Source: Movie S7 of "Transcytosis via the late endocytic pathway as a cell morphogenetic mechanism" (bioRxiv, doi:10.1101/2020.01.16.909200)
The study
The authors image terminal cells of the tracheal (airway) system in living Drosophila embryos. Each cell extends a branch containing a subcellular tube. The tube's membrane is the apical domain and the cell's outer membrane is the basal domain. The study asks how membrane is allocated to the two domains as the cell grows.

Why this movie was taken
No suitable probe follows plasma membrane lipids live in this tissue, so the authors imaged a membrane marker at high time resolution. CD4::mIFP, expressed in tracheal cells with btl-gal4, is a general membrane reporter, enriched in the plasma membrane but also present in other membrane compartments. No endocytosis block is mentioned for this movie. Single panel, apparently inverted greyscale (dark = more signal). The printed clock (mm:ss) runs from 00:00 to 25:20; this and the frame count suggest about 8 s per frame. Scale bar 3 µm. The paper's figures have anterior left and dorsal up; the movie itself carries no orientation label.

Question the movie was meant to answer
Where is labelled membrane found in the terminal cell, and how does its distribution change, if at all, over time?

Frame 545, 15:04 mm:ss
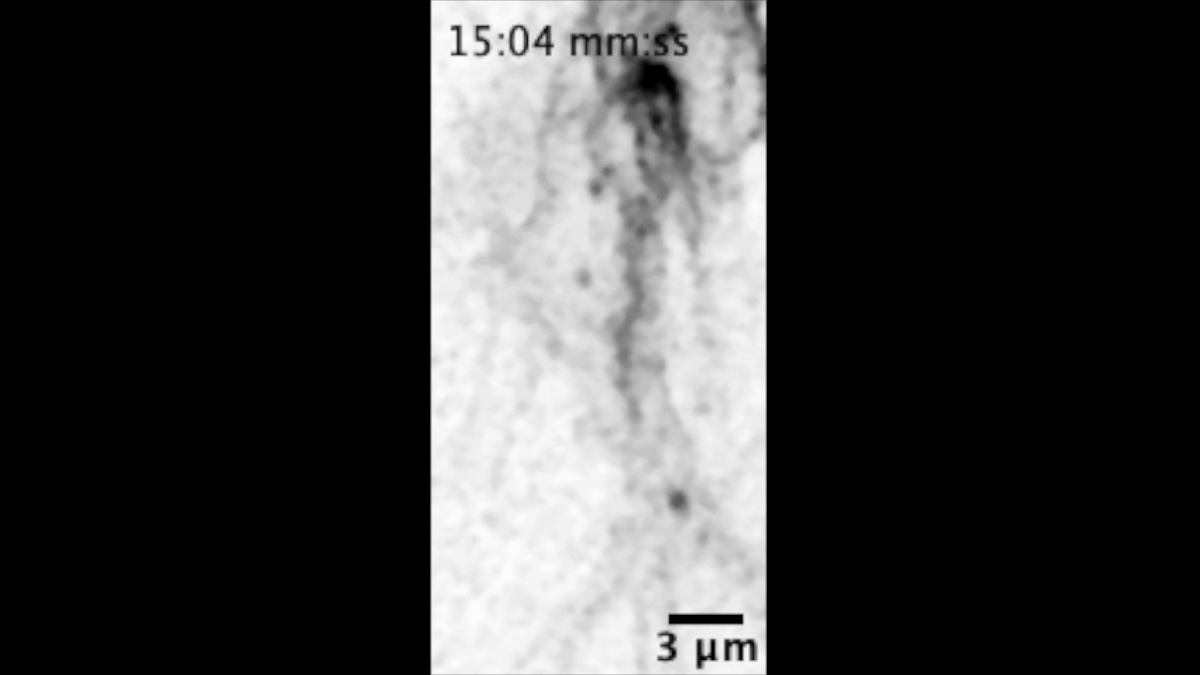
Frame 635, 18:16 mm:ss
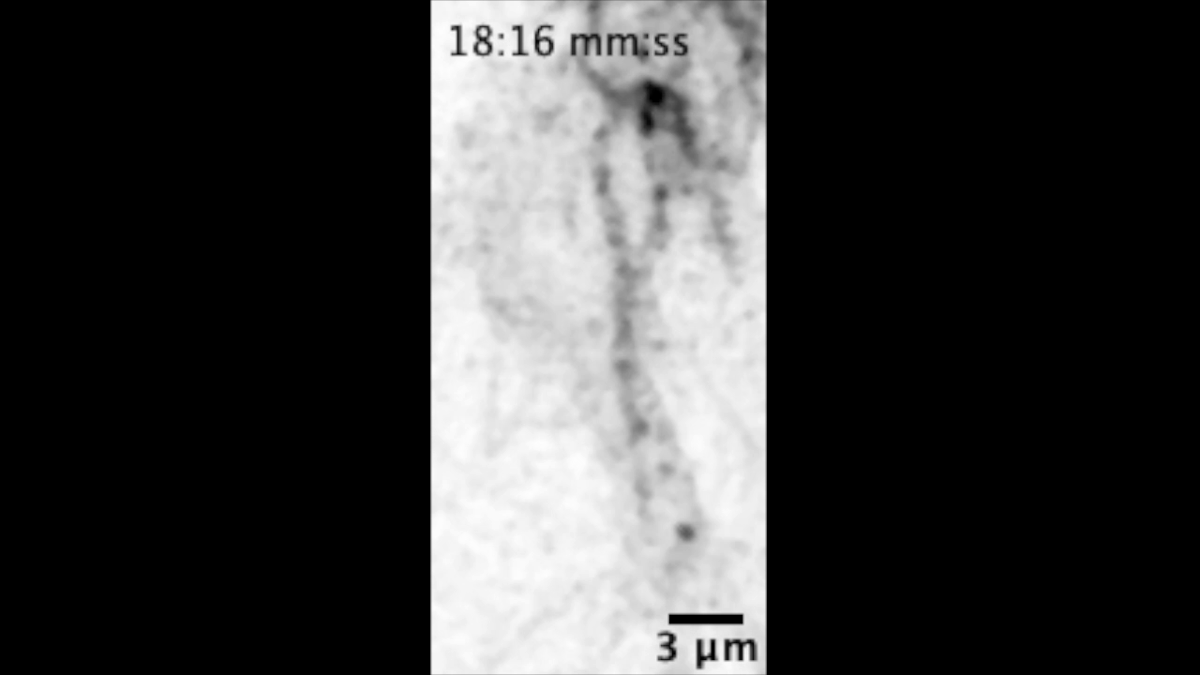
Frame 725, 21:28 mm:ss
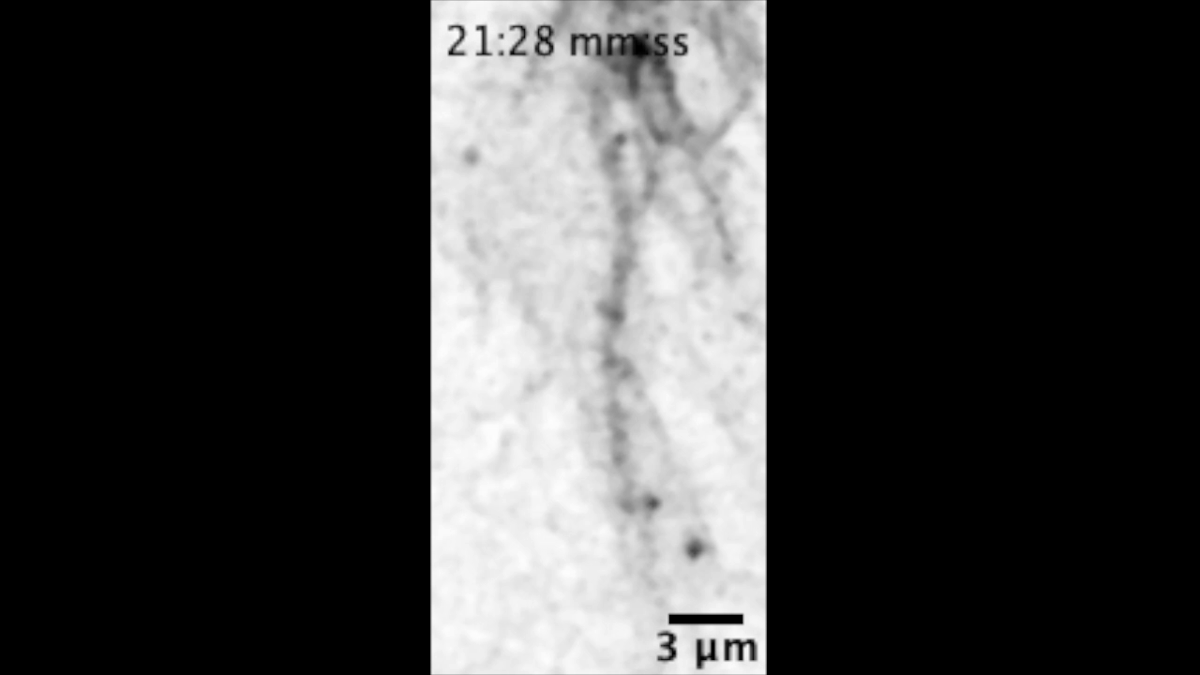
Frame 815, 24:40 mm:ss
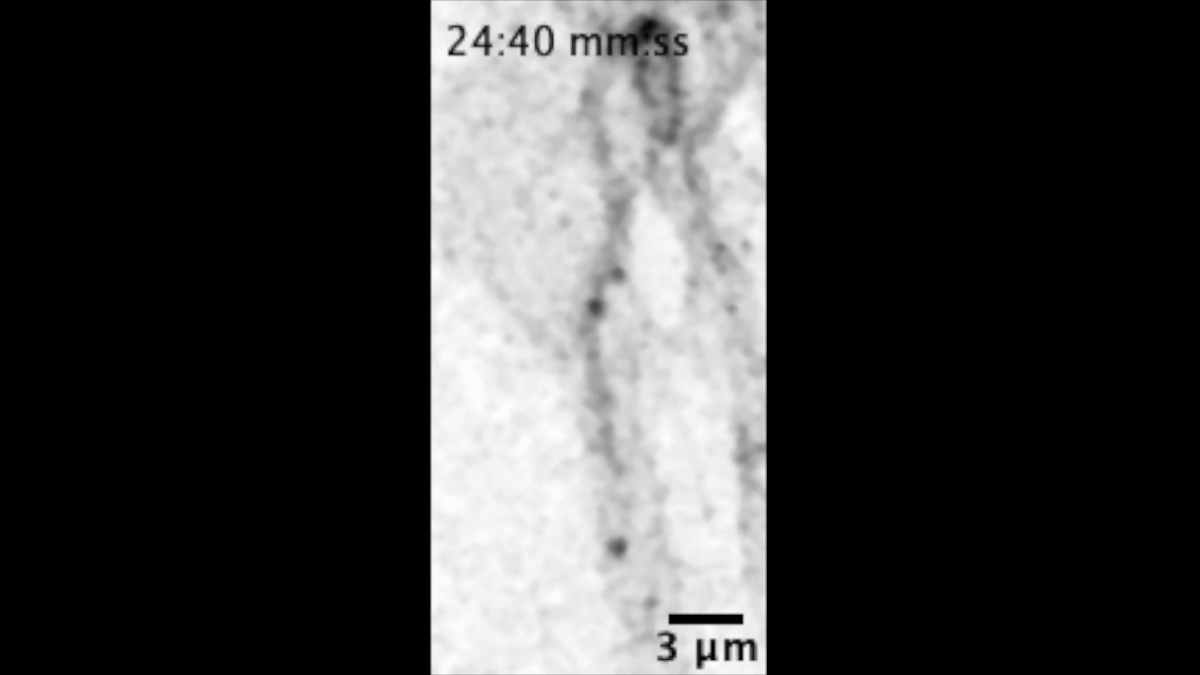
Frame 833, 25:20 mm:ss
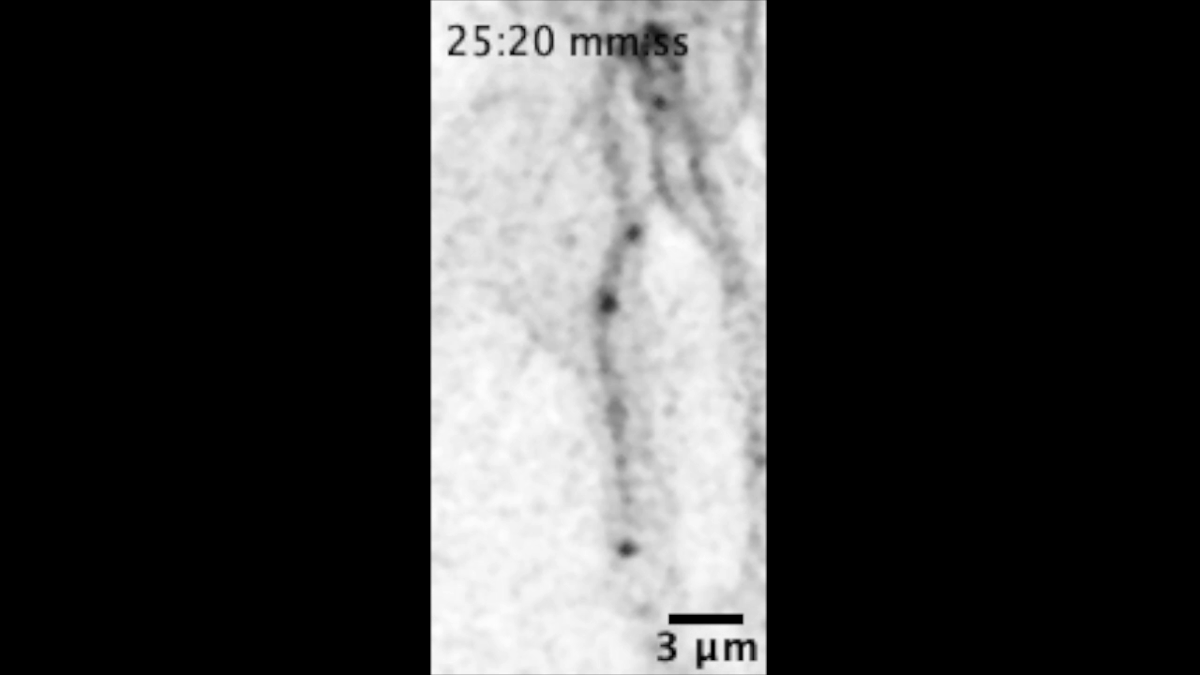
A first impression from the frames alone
One punctum makes a round trip to the basal edge, slow outward and several times faster back. Seen: a dense punctum crosses the cell body from 19:20, reaches the margin about 20:08, follows it to a filopodial base by about 20:56, then retraces the margin by 21:20. Noted speeds are about 0.06 µm/s out and 0.23 µm/s back. Inference: the asymmetry suggests different drivers for the two legs, perhaps slow tethered or cortical movement outward and microtubule motor transport inward. A basal visit is what an organelle collecting basal membrane for inward delivery would make. Uptake is not visible.

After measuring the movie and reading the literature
One vesicle drifts out, then runs back fast
In one growing fly airway cell, one bright membrane vesicle crept along near the cell's edge for about a minute and a half and then travelled back about three to four times faster; this was seen once, ordinary stop-and-go two-way transport is the likeliest account but was not tested, and no uptake of surface membrane is visible.

The track is real, once, in one cell. In Movie S7 a dense CD4 punctum is the dominant off-tract spot in 16 of 16 images from 19:20 to 21:20, at 10-26 SD of filtered noise. Whole-field shift is under 1 px per frame and repeated frames were removed.

It moves ventrally and along near the basal edge at a mean of 0.067 µm/s, stop-and-go (12 steps, 0.016-0.139 µm/s), then runs back near the margin at 0.229 µm/s (3 steps). The first reader's speeds are right. Its origin is unseen: it appears abruptly about 3 µm inside the edge. Contact with the basal membrane is not shown, because the edge contour depends on threshold. A further 4.7 µm jump after 21:20 is linked by exclusion only.

The tests the interpretation needs could not be run: S7 has no microtubule, motor, Rab or surface label, no volumes and no perturbation. Direction-dependent drivers would need many tracks; this is one, with p=0.03 chosen after the fact. A fast return was seen in 1 of 3 margin puncta followed by hand. A second S7 punctum went dorsal at only 0.01-0.15 µm/s, and one in S2 gave a single dorsal step of 0.126 µm/s before the movie ended. Fig. 6A shows an outward run that I estimate by eye at about 0.3 µm/s. S2 step speeds are equal in both directions, with a gate too tight for fast steps.

Some results go against an ordinary reading. The return is about twice the paper's mean vesicle speed, no other linked step reached it in S7 or S2 (maxima 0.164 and 0.169), and I measured no outward fast run in S7. The S7 linker also missed the known fast return, so this is weak either way.

Brightness peaks at 20:24-20:32 and falls by 20:40. Return values average higher than before but overlap, so uptake is neither shown nor excluded.

I favour ordinary two-way transport with pauses, about 75%; vesicle identity and motor are inferred. Purified vesicles with opposing motors behave so (PMC10662051). The paper plots 28 tracks with a dorsal minority, and its model already has a basal-to-MVB arrow. It does not, in what I read, describe this trip or compare the legs.

Deciding test: volumes at 1 s with a microtubule marker, comparing run speeds by direction with pauses removed, plus a surface pulse label.

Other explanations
1. Different drivers for the two legs (cortical or tethered outward, microtubule motor back): about 12%. For: the speed difference; a path near the margin in the slow phase; no other linked step as fast as the return. Against: n=1; no cytoskeletal marker; slow dorsal travel by 1 other margin spot; 1 fast ventral run in Fig. 6A; equal speeds in S2.

2. Two different puncta taken for one: about 7% for 19:20-21:20. Against: one dominant spot in 16 of 16 frames, at similar brightness. For: the 21:04 image looks elongated or double, so a meeting or splitting is not excluded, and steps of 1.8 and 2.95 µm follow. For the later 21:20-21:28 jump I put two objects at about 35%.

3. Collection of basal membrane: under 5% as something this movie shows. Brightness rises about 1.5-fold at 20:24-20:32 and is down by 20:40 (12.97k); return values average higher than before but overlap. Depth or focus change would do the same. Untestable here without a surface label.

4. Drift or repeated frames: excluded. Bleaching cannot produce motion; bleaching was not corrected in the intensities.

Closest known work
Nearest: PMC7429744 (EMBO J version of the source; opened at search passages). Same: CD4::mIFP vesicle tracking, net distal displacement, vesicles faster than the tube tip. Differs: in those passages no per-leg speeds and no margin round trip. What is left as new is one described track, with no established rule.

- PMC10662051 (opened at search passages): in vitro vesicles with dynein and kinesin-3 show runs, pauses, reversals and elongation at pauses. Same behaviour class; purified system, faster velocities.
- PMC7661041 (opened at search passages): Shot links microtubules and actin in terminal cells. The passages gave no vesicle motility and no microtubule polarity, so a motor cannot be assigned.
- PMC9452499 (abstract only): bidirectional lysosome transport by kinesin and dynein.

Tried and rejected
- Drift: measured and too small.
- Two-object reading: dominant spot in 16 of 16 frames; only the 21:20-21:28 jump stays doubtful.
- Retained intensity gain: not shown. Return mean is higher than before (15.8k against 12.4k), ranges overlap, later values are lower.
- Margin contact: contour distance is threshold-dependent, so only closeness is claimed.
- Motion blur as support for the fast run: agrees at 21:04, not at 21:12.
- General asymmetry in S7: automatic linking gave 5 tracks (12 dorsal, 20 ventral steps), p=0.51. Two of the 5 are pieces of this punctum's outward leg, and its known fast return was not linked, so this null fails its positive control and counts for little.
- Same test in S2: p=0.97. Gate about 0.19 µm/s, so it speaks only to slow and moderate steps; no fast positive control.
- Tip-region view of S7: no outward fast run that I could measure reliably, which goes against my reading; the only outward example is the by-eye estimate from Fig. 6A.

